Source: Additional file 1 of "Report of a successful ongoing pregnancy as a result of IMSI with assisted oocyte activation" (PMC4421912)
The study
The authors describe one couple treated for male infertility with globozoospermia (round-headed sperm lacking an acrosome). Mature human oocytes were each injected with a motile round-headed sperm chosen under high magnification (IMSI), then placed for 15 minutes in oocyte activation medium containing calcium ionophore, washed and cultured.

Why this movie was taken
It is the time-lapse record of one injected oocyte, kept in an EmbryoScope incubator in CSCM medium. It is a single greyscale transmitted-light view with no fluorescent marker. The label at lower left reads "Well 06"; the clock at lower right gives hours, running from 0.4 h to 113.6 h, and the paper times its stages from injection. Images were captured every 15 minutes in 4 focal planes; which plane is shown is not stated. Many movie frames are repeats, so use the printed clock for timing. No scale bar is given.

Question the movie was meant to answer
What happens to this oocyte over the days after sperm injection and ionophore treatment, and when does each visible change occur?

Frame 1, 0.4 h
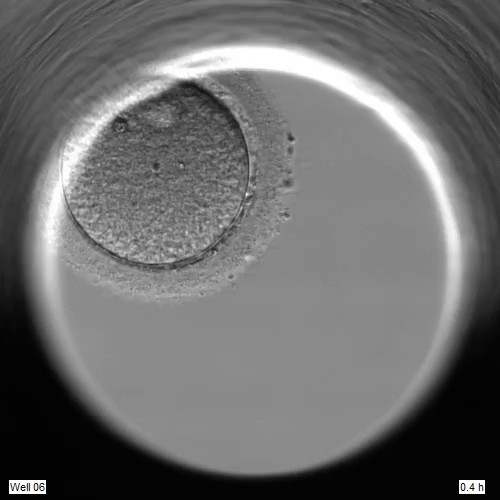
This is a single mature human oocyte, held in metaphase II by high CDK1–cyclin B activity until a calcium signal releases it. Its finely granular cytoplasm almost fills the zona pellucida, the thick glycoprotein coat around it, which still carries bits of debris that are probably cumulus remnants. Normally the fertilizing sperm delivers PLCζ, which sets off repeated calcium releases from the oocyte's own stores. These lead to cyclin B destruction, completion of meiosis with a second polar body, cortical granule release and assembly of two pronuclei. In other work, round-headed sperm often lack PLCζ along with the acrosome. Injection bypasses the missing acrosome, since the sperm need not penetrate the zona, but not the missing trigger. Ionophore supplies a calcium rise from outside, so the movie asks whether this egg will activate and whether the sperm's chromatin and centriole can then support development.

At 0.4 h the oocyte is intact and a single cell, so it has survived injection so far, but it shows no pronucleus and no clear second polar body. That is expected this early and does not tell us whether activation has begun. No first polar body can be identified with confidence either. A small round body near the cortex could be a vacuole, a granule, or a small polar body or fragment lying over the egg. The tiny central spots are probably granules; none can be identified as the sperm head.

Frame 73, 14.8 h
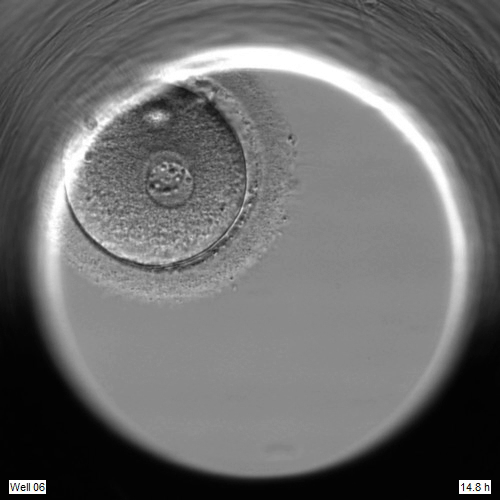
The oocyte has activated: it has left metaphase II and rebuilt a nucleus, so CDK1 activity must have fallen enough for a nuclear envelope to form around decondensing chromatin. A faint granular patch appears about halfway between the cell centre and its edge by 5.8–6.0 h. By 8.2 h it is an outlined pronucleus filled with nucleolar precursor bodies. It then moves inward and lies close to the cell centre by 14.8 h with a sharper outline.

In human zygotes, dynein moves pronuclei along microtubules of the sperm aster, so this centring hints at a working sperm centriole but does not prove it. A fainter contour overlaps the clear pronucleus by 10.0 h, probably a second one at another depth. That matters, because ionophore alone can activate an egg parthenogenetically with one pronucleus.

The round body seen at 0.4 h drifts over the egg, reaches its edge by about 7 h and is a pale ring clearly outside the egg's outline by about 12 h. It is therefore extracellular, probably a polar body or fragment rather than a vacuole, and was not the pronucleus's source. A second ring appears between egg and zona from about 12.4 h, on the side where the pronucleus formed. The two could be the first and second polar bodies, but neither was seen being extruded.

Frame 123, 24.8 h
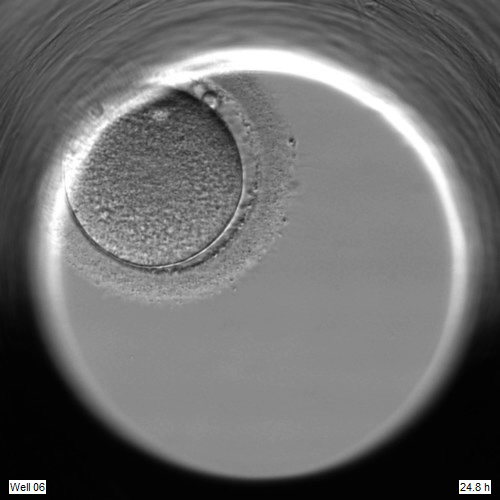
The zygote has left its first interphase and entered mitosis, dissolving its nuclear envelopes. Two pronuclei lie at the cell centre, and between 22.0 and 22.6 h they shift apart enough to show as two offset, overlapping discs. Their nucleolar precursor bodies line up along the shared boundary. The precursor bodies fade by 22.8 h, a smooth disc without them remains at 23.0 h, and by 23.2 h it too is gone, leaving uniform granular cytoplasm. This long hold followed by loss within about an hour, nucleolar material first, fits DNA replication and then CDK1–cyclin B reactivation, which disassembles nucleoli and phosphorylates lamins and pore proteins.

The two discs are the strongest evidence so far for two apposed pronuclei, though paternal origin is still inferred. In other mammalian zygotes, centrosomes may help cluster chromosomes at the pronuclear interface [PMC8563290], so the alignment fits a working sperm centrosome without proving it.

At 24.8 h the cell remains undivided, with no furrow. Chromosomes and spindle cannot be seen without a label, but human zygotes typically cleave two to three hours after breakdown, so this is not yet a delay. A rounded body beside the cortex is now clearer and is probably a polar body.

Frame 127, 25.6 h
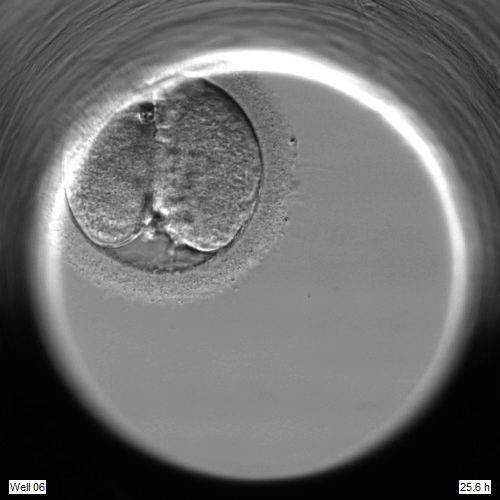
The zygote has completed its first visible cleavage into two blastomeres, which implies that anaphase began and CDK1 activity fell again. It is still one cell at 25.0 h. By 25.2 h the cortex folds in on the polar body side while the opposite side has only flattened; by 25.4 h both sides are deeply cleft, and at 25.6 h a boundary crosses the embryo. Probably the spindle midzone activates RhoA at the equator, and an actomyosin ring constricts, here starting asymmetrically.

The blastomeres round up and reshape the perivitelline space, opening a pocket below the cleft. Small blebs or fragments appear in the cleft, while a rounded body at its other end could be the displaced polar body or a fragment. One blastomere looks larger, but tilt could contribute.

Division into two, not three, favours a bipolar spindle and fits a working sperm centriole, though parthenotes can also cleave. Daughter nuclei and abscission cannot yet be confirmed.

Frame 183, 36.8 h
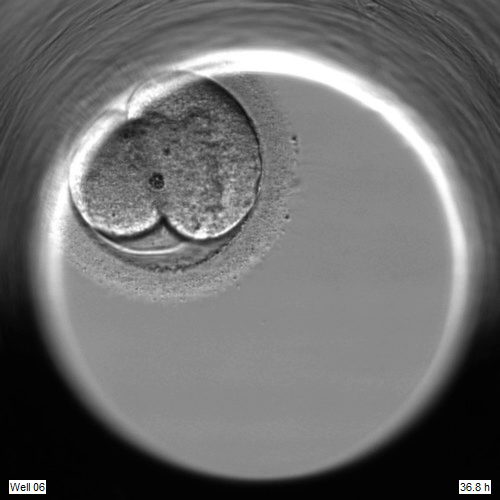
The two-cell embryo has passed through an interphase and is now in its second round of cleavage. The cortex is still active at 27.4 h, when one blastomere is indented and wavy, then relaxes; the blebs in the cleft are gone by 29.4 h, as expected when mitotic contractility subsides. The blastomeres slide over each other and overlap in depth.

The smaller-looking blastomere has rebuilt a nucleus with several nucleolar precursor bodies by about 29 h, supporting successful chromosome segregation to that side. The nucleus remains visible, and looks larger, to about 34 h; it fades around 34.6 h and is gone by 35.0–35.2 h, probably through nuclear envelope breakdown, though focus could contribute. The other nucleus is never certain.

Between 36.4 and 36.6 h that same blastomere's smooth outline is abruptly replaced by a smaller cell beside a new cleft, with an extra curved edge beyond it at another depth. It has probably divided about one and a half hours after losing its nucleus, making at least three cells, though not a firm count. A cycle of about 11 hours is normal for human embryos. The small dark body over the overlap persists and may be a polar body or fragment.

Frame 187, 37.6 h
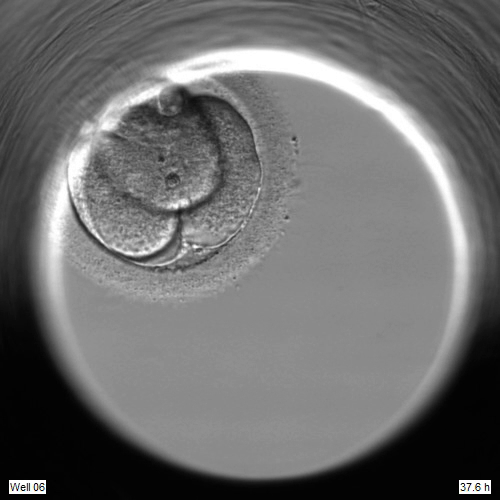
The embryo has now clearly gone beyond two cells: its second round of cleavage has produced at least three blastomeres, firming up the tentative count in my last note. Most of the change comes between 37.0 and 37.2 h, when the wavy, indented contours across the embryo give way to a distinct cell edge overlapping the two lower blastomeres. By 37.6 h that cell has a smooth, rounded margin, which fits cortical tension rounding a daughter cell after its actomyosin ring constricts.

The outer outline of the right-hand blastomere retracts from the zona as the new edge appears, so that blastomere is probably the one that divided, though cells sliding in depth could contribute. A fourth cell may lie behind; sister blastomeres often divide slightly out of step.

A small rounded body emerges in the gap beside the zona, either a fragment shed during division or a polar body brought into view. No nuclei are evident, so chromosome segregation cannot be judged yet.

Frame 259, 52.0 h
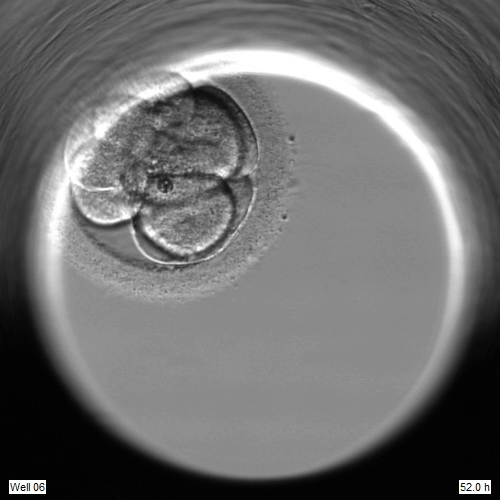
The embryo has spent about twelve hours between its second and third rounds of cleavage, most of it in a quiet interphase. From 40.0 to 49.4 h the three clear blastomeres hold their places, while a second curved edge inside the lower-left cell persists and widens. This supports a fourth cell overlapping in depth, so the second round was probably completed. A spotted patch in the upper cell at 40.0 h and another in the right-hand cell at about 43.2 h may be nuclei with precursor bodies, but neither stays clear.

Division then comes in quick succession. Between 49.4 and 49.6 h the right-hand blastomere splits into two rounded daughters of similar size while its neighbours look unchanged. The upper cell is replaced by a smaller rounded one by 50.2 h, the lower-left pair separates into a side cell and a bottom cell by 50.6 h, and another boundary crosses the side cell by 52.0 h. The cells are out of step, but by only an hour or two. I read at least six cells, not a firm count. The embryo still fits its zona: cleavage partitions the egg's cytoplasm without growth.

In other work, major human genome activation occurs around four to eight cells; this view cannot show it.

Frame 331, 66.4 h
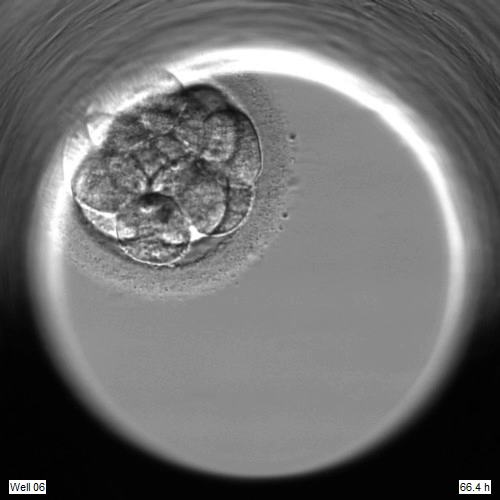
The embryo has spent roughly twelve hours mostly in interphase, then divided again in a rapid burst. Between 52.0 and 54.4 h the left-hand cells rearrange, perhaps finishing the third round, and the large outlines then hold until about 61.6 h. By 64.0 h the notch between the two large right-hand cells has become shallower. This could be cadherin-based adhesion starting to flatten their contact, though cell movement or pre-division reshaping could do the same.

Between 64.0 and 66.4 h many smaller, rounded cells replace those outlines, so several blastomeres have divided close together. I read at least ten cells, but overlap prevents a firm count. Their separate, domed margins show the embryo is not compacted; mitotic rounding would oppose adhesion.

The small dark body moves from the centre into a cleft by 54.4 h and later fades from view, which suits a loose polar body or fragment. Continued cleavage beyond eight cells is consistent with embryonic genome activation, but does not show it.

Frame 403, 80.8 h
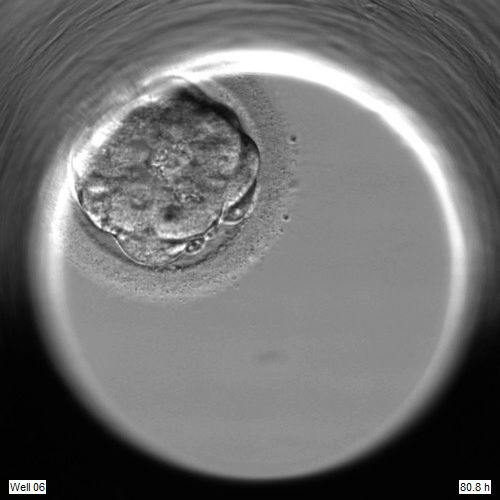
The embryo has compacted into a morula: its separate blastomeres have become one adherent mass. Division comes first. At 68.8 h a large rounded cell still stands out at the lower right; by 69.0 h two smaller domed cells occupy its place, so it has probably just divided. From about 70 h the domed outlines begin to merge, though deep clefts remain at 71.2 h. By 73.6 h most boundaries have blurred and the mass has a smoother margin, pulled away from part of the zona. Cells have not fused; flattened contacts simply scatter less light. In other work, E-cadherin adhesion and actomyosin tension at the outer cortex drive this, and tension is the main force in human embryos.

Compaction looks incomplete. By 78.4 to 80.8 h, small vesicle-like bodies and a granular bulge lie between the mass and the zona, probably fragments and one or more excluded cells.

A paler round area near the centre at 78.4 h becomes a granular patch by 80.8 h. It could be early fluid accumulation, but no cavity is defined. The dark body inside the mass persists from 73.6 h; its identity is uncertain. Polarity and lineage choice cannot be seen here.

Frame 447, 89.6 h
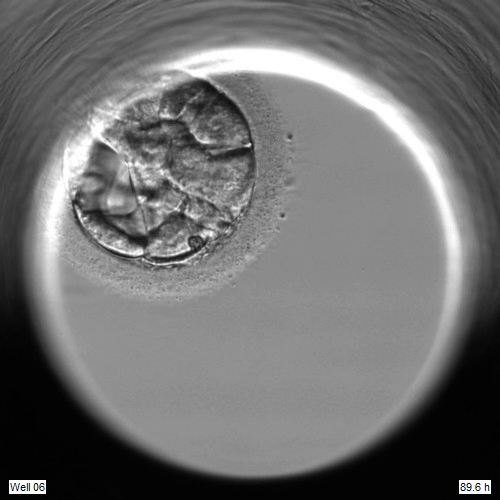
The morula loosens briefly, recompacts and then cavitates, turning into an early blastocyst. At 81.2 h its margin is fairly smooth apart from one bulge. By 81.4–82.2 h several rounded cells newly push out from it, which fits a burst of divisions or a passing loss of adhesion. They flatten again over the next few hours, and by 86.6 h the mass fills the zona and fine straight cell boundaries appear.

A small, angular gap opens off-centre, beneath the outer cells, by about 87.4 h. It is a definite clear space by 88.2 h, and by 89.6 h it is several times larger. Its edges are shared by several cells, which favours an extracellular blastocoel over a round intracellular vacuole. In other mammalian embryos, outer cells seal with tight junctions while Na⁺/K⁺-ATPase pumps ions inward; water follows and pressure separates cell contacts. The straight, taut boundaries fit such loading, and the outer cells are probably becoming trophectoderm. No inner cell mass is distinct yet.

The central granular patch at 80.8 h disappeared without opening, so it was probably not early fluid, and the bulge I called excluded cells was probably at least partly reincorporated. The dark body now sits at the margin, fitting a fragment or polar body.

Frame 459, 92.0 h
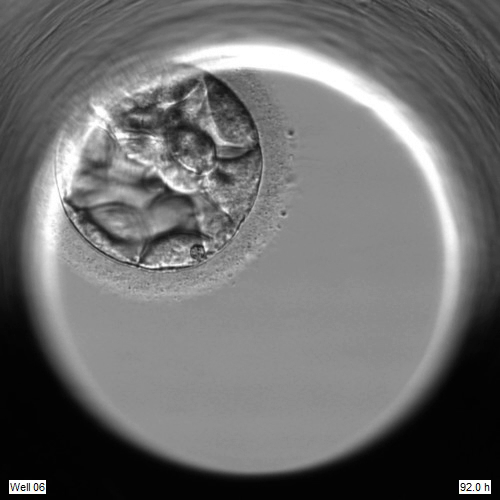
The blastocoel is expanding fast and has begun to stretch the embryo, so the outer epithelium must be sealed well enough to hold pressure. At 89.6 h a thin, taut boundary limits the cavity. Clear space lies on both sides of it by 90.0 h, and by 90.4 h its lower part has gone, leaving one broad cavity. Fluid probably forced open a cell contact and joined neighbouring spaces, as when microlumens merge in mouse embryos.

By 92.0 h the cavity fills much of the lower-left half, and the embryo is roughly 5–7% wider. The zona's inner edge moves out more than its outer edge, so the coat is thinning under load. This is the first clear growth in overall size, and it comes from water intake.

Cells lining the cavity are still domed or thick, not fully flattened trophectoderm. The remaining cells are crowded to the opposite side, but an inner cell mass is not yet certain. A rounded cell appears there at 92.0 h, either entering mitosis or moving into focus.

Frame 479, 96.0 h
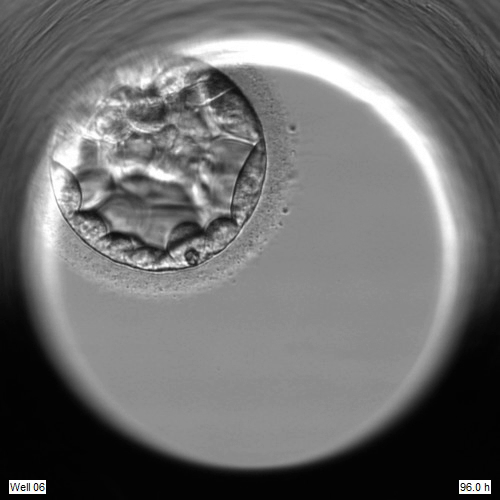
The blastocyst has partly collapsed and refilled, and its wall now contains more, smaller cells. Swelling continues to about 93.0 h. Between 93.2 and 94.2 h the cavity shrinks, the embryo narrows by about 5%, the zona thickens slightly, and the lower cells pull a little away from it. By 94.8 h it is re-expanding, and at 96.0 h it is about 3% wider than at 92.0 h, so the epithelium resealed and ion-driven water entry resumed.

The wall cells change in two steps. Along the lower-right wall, separate domed cells stand out by 92.6 h, while the embryo is still swelling. The broad cell at the bottom stays single until the shrinkage has begun, and only at 93.8–94.4 h gives way to a row of small domes that persists after refilling, which suggests division. In mouse blastocysts, mitotic rounding can loosen trophectoderm junctions and let fluid leak out. That may have happened here, but the order also fits leakage or cortical contraction first, with relaxed wall cells then rounding up.

The rounded cell seen at 92.0 h is lost among smaller cells by 92.6 h, favouring mitosis without proving it. Lens-shaped cells now flank the cavity, fitting trophectoderm being stretched. The crowded cells opposite may include the inner cell mass, but overlying wall cells blur its edge.

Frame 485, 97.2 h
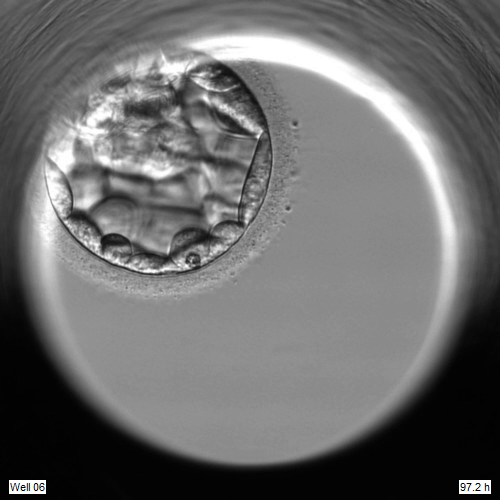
The blastocyst is in a sustained refill, with fluid entry outpacing any leak: it widens by about 5–6% with no dip, roughly 17–18% more volume if the swelling is even in all directions. The zona's inner edge again moves out more than its outer edge, so the coat keeps thinning.

The blastocoel is also spreading around the crowded cells. From about 96.4 h, and most clearly by 97.0 h, clear space opens between them and the adjacent upper-right wall, whose cells now stand out as separate lens shapes. Pressure is probably peeling apart weaker contacts while the wall's junctions hold. The clump left behind has a sharper lower and side margin, which strengthens the case for an inner cell mass, though wall cells still overlie it and fate needs markers.

The long cell on the right flank thins and lengthens, as expected for stretching trophectoderm. The lower wall cells remain domed, and one becomes rounder from about 96.4 h, possibly approaching mitosis, though focus could contribute.

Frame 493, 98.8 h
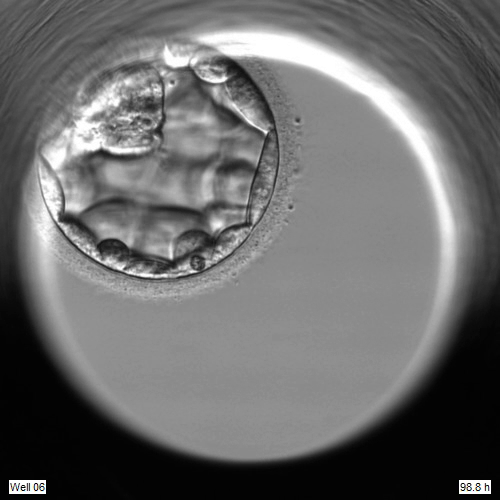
The blastocoel has opened around the crowded cells, leaving a discrete clump attached to one side of the wall, the best evidence so far for an inner cell mass. Between 97.2 and 98.0 h its free side draws back from the upper-right wall and fluid fills the gap. From 98.2 h its side and lower margins are sharp, with a small knob and tags at the corner, perhaps remnants of broken contacts. Pressure probably peels weak adhesions while the inner cells stay bound to each other and to the overlying polar trophectoderm; active compaction could help. Epiblast and hypoblast cannot be told apart here.

Expansion continues without a visible collapse: the embryo is about 5% wider, and the zona thins further as its inner edge advances more than its outer edge. The upper-right wall cells become flatter, as stretching trophectoderm should. The lower wall cell I suspected of nearing mitosis remains domed and has not visibly divided, so that reading is weaker. A tiny body beside the clump from 98.2 h is probably debris or a cell fragment.

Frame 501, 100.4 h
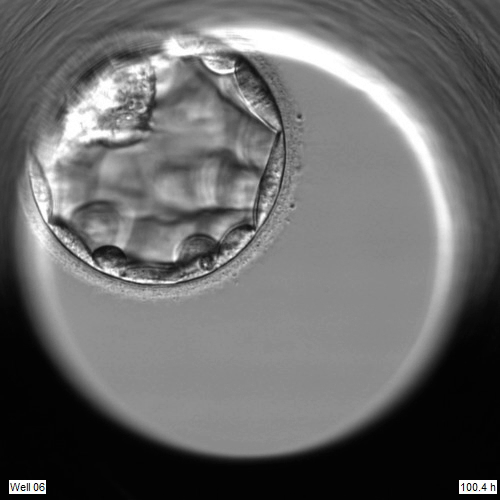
The blastocyst keeps expanding without a collapse, so ion-driven water entry still outpaces leakage and the epithelial seal is holding. The embryo is about 6% wider than at 98.8 h, or nearly 20% more volume if the swelling is even. The zona's outer edge barely moves while its inner edge advances, so the coat is clearly thinner but unbroken; this is stretching, not hatching.

The inner cell mass candidate moves outward with the wall, keeping roughly its size and its attachment as the blastocoel grows beside it. That supports firm adhesion to the overlying polar trophectoderm, although its free margin looks rougher and less sharply focused.

Between 99.0 and 99.4 h, a broad curved contour in the lower wall gives way to separate rounded domes, and one on the left persists to 100.4 h. Trophectoderm cells there may have divided, enlarging the wall's cell supply, but these cells lie out of focus, and rounding or a slight turn of the embryo could look similar. The domed cells at the lower margin still have not flattened.

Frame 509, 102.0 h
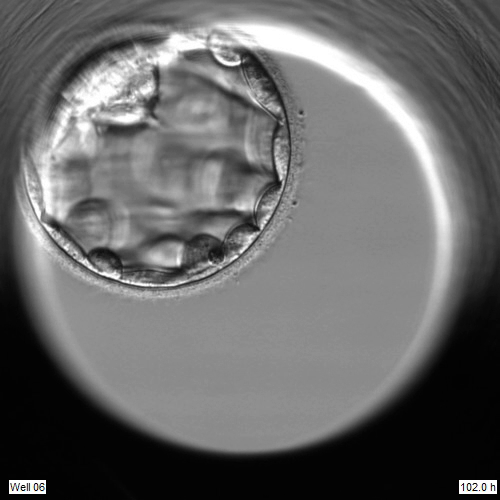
The trophectoderm is adding cells while the blastocyst keeps swelling. The long, thin cell on the right flank stays single until 101.2 h. By 101.4 h a notch divides its inner surface, and two shorter cells, the lower one more domed, persist to 102.0 h. This is probably a division within the plane of the wall, leaving both daughters in the epithelium. No collapse accompanies it, so the seal evidently held through this division; that weakens mitosis alone as the cause of the shrinkage at 93.2–94.2 h.

The embryo widens by about 4–5%, roughly 13–15% more volume if the swelling is even, and its zona stretches further. The inner cell mass candidate stays attached, but its free margin retreats toward the wall by 102.0 h, mostly after 101.4 h. It may be flattening against polar trophectoderm or losing weak side contacts, though a slight turn could contribute.

By 101.8 h a faint rounded contour projects beyond the small lens-shaped cell at the top. It could be a bleb or a first herniation through the zona, but glare there prevents calling it hatching.

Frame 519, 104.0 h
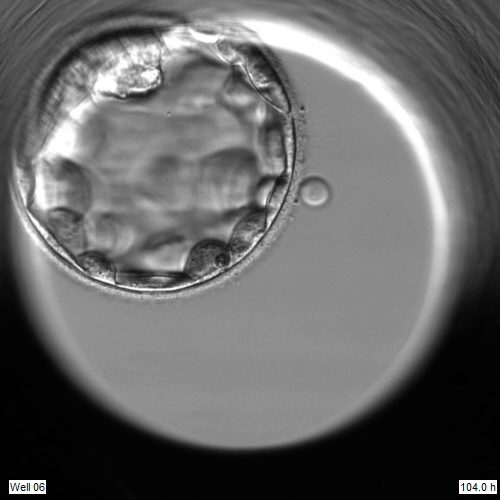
The blastocyst has probably pushed a bleb through its zona. A small clear bead appears just outside the coat on the right flank at 102.2 h, beside the lower daughter of the cell that divided at about 101.4 h, and is a sphere by 102.6 h. At 102.8–103.0 h it is a teardrop tapering toward the embryo, then it rounds up and stays there. Internal pressure probably squeezes trophectoderm membrane or cytoplasm through a narrow channel, perhaps the injection track. Nothing shows a whole cell escaping, so this is not established hatching, and a detached vesicle is possible. The contour at the top is no longer clear, which weakens that site as a herniation.

Expansion continues, about 5% in width, so any breach has not broken the epithelial seal. In the lower-left wall, a domed cell gives way to two adjoining domes by 103.0 h, probably another division. The inner cell mass candidate becomes smaller and rounder, mostly between 103.0 and 103.4 h, losing its corner tag. Compaction is likely, though a changed viewing angle could contribute.

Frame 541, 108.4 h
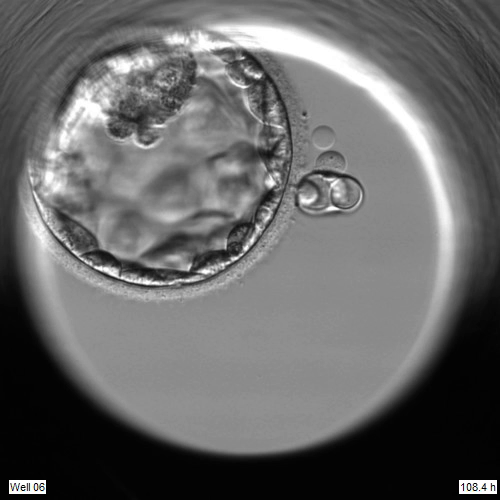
The blastocyst has begun to extrude cellular material through a narrow breach in its zona, and is then losing internal pressure fast. The external sphere stays alone through 105.0 h. By 105.2 h a granular body appears at the same spot, pushing it aside. It enlarges until about 108.2 h, becomes lobed, and by 108.4 h is two large rounded compartments against the coat, with two spheres beside them. This makes early hatching of trophectoderm likely, though no nucleus proves whole cells rather than big blebs.

The embryo keeps stretching until about 107.0 h, then narrows by roughly 11–12% by 108.4 h, about 30% of its volume if the shrinkage is even. The zona thickens by about half as it recoils elastically. This is a larger collapse than the one at 93.2–94.2 h, and it starts in the same 15–20 minutes that the extruded body is reshaped. Leakage at the breach or cortical contraction could explain it.

Along the lower-right wall, a large domed cell gives way to smaller ones by 106.2 h, before the collapse, probably through division. The inner cell mass looks bigger and granular, with two rounded lobes sharpening from 107.6 h. A blurred shadow there since 104.8 h suggests the lobes partly came into focus; they could be loosely attached cells or blebs.

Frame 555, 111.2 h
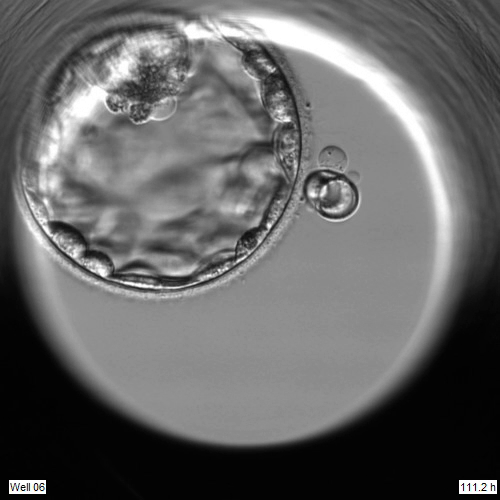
The blastocyst bottoms out of its collapse and then regains pressure. It keeps shrinking to about 109.4–109.6 h, when it is 15–17% narrower than at its 107 h peak, or about 40% smaller in volume if the change is even. The zona is then at its thickest since the embryo expanded. Clinical time-lapse work calls a loss below 50% a contraction rather than a collapse [PMC6993169]. From 109.8 h it swells quickly, by about 15% in width by 111.2 h, and the zona thins again. Water entry has therefore overtaken the leak, and the seal was restored within minutes to an hour. Lower wall cells stretch thin as it refills, but two neighbours at the lower left round into domes, so strain is shared unevenly; no division is clear there.

The extruded material does not grow during this refill. Its two compartments slide together from 109.4 h and look like one sphere with an inner contour by 110.2 h, probably stacked in depth, though merging is possible. That weakens my reading of early hatching: these may be blebs or cells pinched off at a plugged channel.

The inner cell mass candidate moves outward with the wall, still attached. Its free-edge lobes shrink, give way to a smoother edge at 110.8 h, and by 111.0 h sit beside a new clear bubble. This favours membrane blebbing, perhaps from cell stress, over stable loose cells, although focus contributes.

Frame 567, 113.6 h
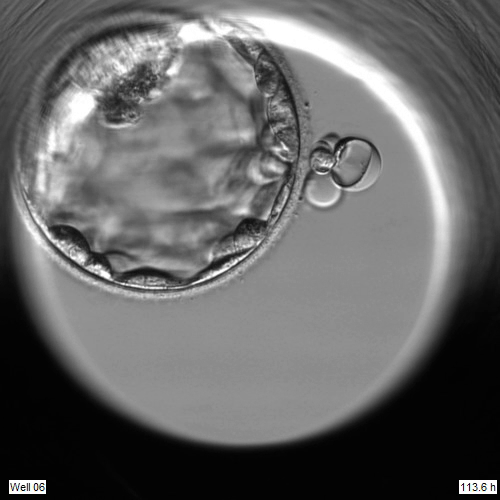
The blastocyst goes through another abrupt contraction and a partial refill before the record ends. It keeps expanding to 111.8–112.0 h, then loses about 8–10% of its width between 112.0 and 112.6 h, roughly a quarter of its volume, while the zona thickens by nearly half. From 113.2 h it swells again, by about 5–7%, but has not regained its 112.0 h size. Each loss takes far less time than steady pumping takes to refill it, which points to a leak or an active contraction. It finishes on day 5 expanded and still inside its zona.

Several parts change together at 112.2 h, as the contraction starts. Outside, the stacked bodies, already separate by 111.8 h and so not merged, swing around a small granular body near the zona. The largest sphere has a clear cap over its contents, favouring a swollen bleb or detached cell over advancing hatching. The flank cell just inside that site takes on irregular, rounded contours. Recoil or leakage at the breach could link these, though the movie cannot show which came first.

The inner cell mass candidate's clear bubble enlarges by 112.0 h, holds granules from 112.2 to 113.0 h, then is gone by 113.2 h, leaving a flatter clump. Cytoplasm probably flowed into a bleb that was then retracted, though bursting or loss of focus is possible.

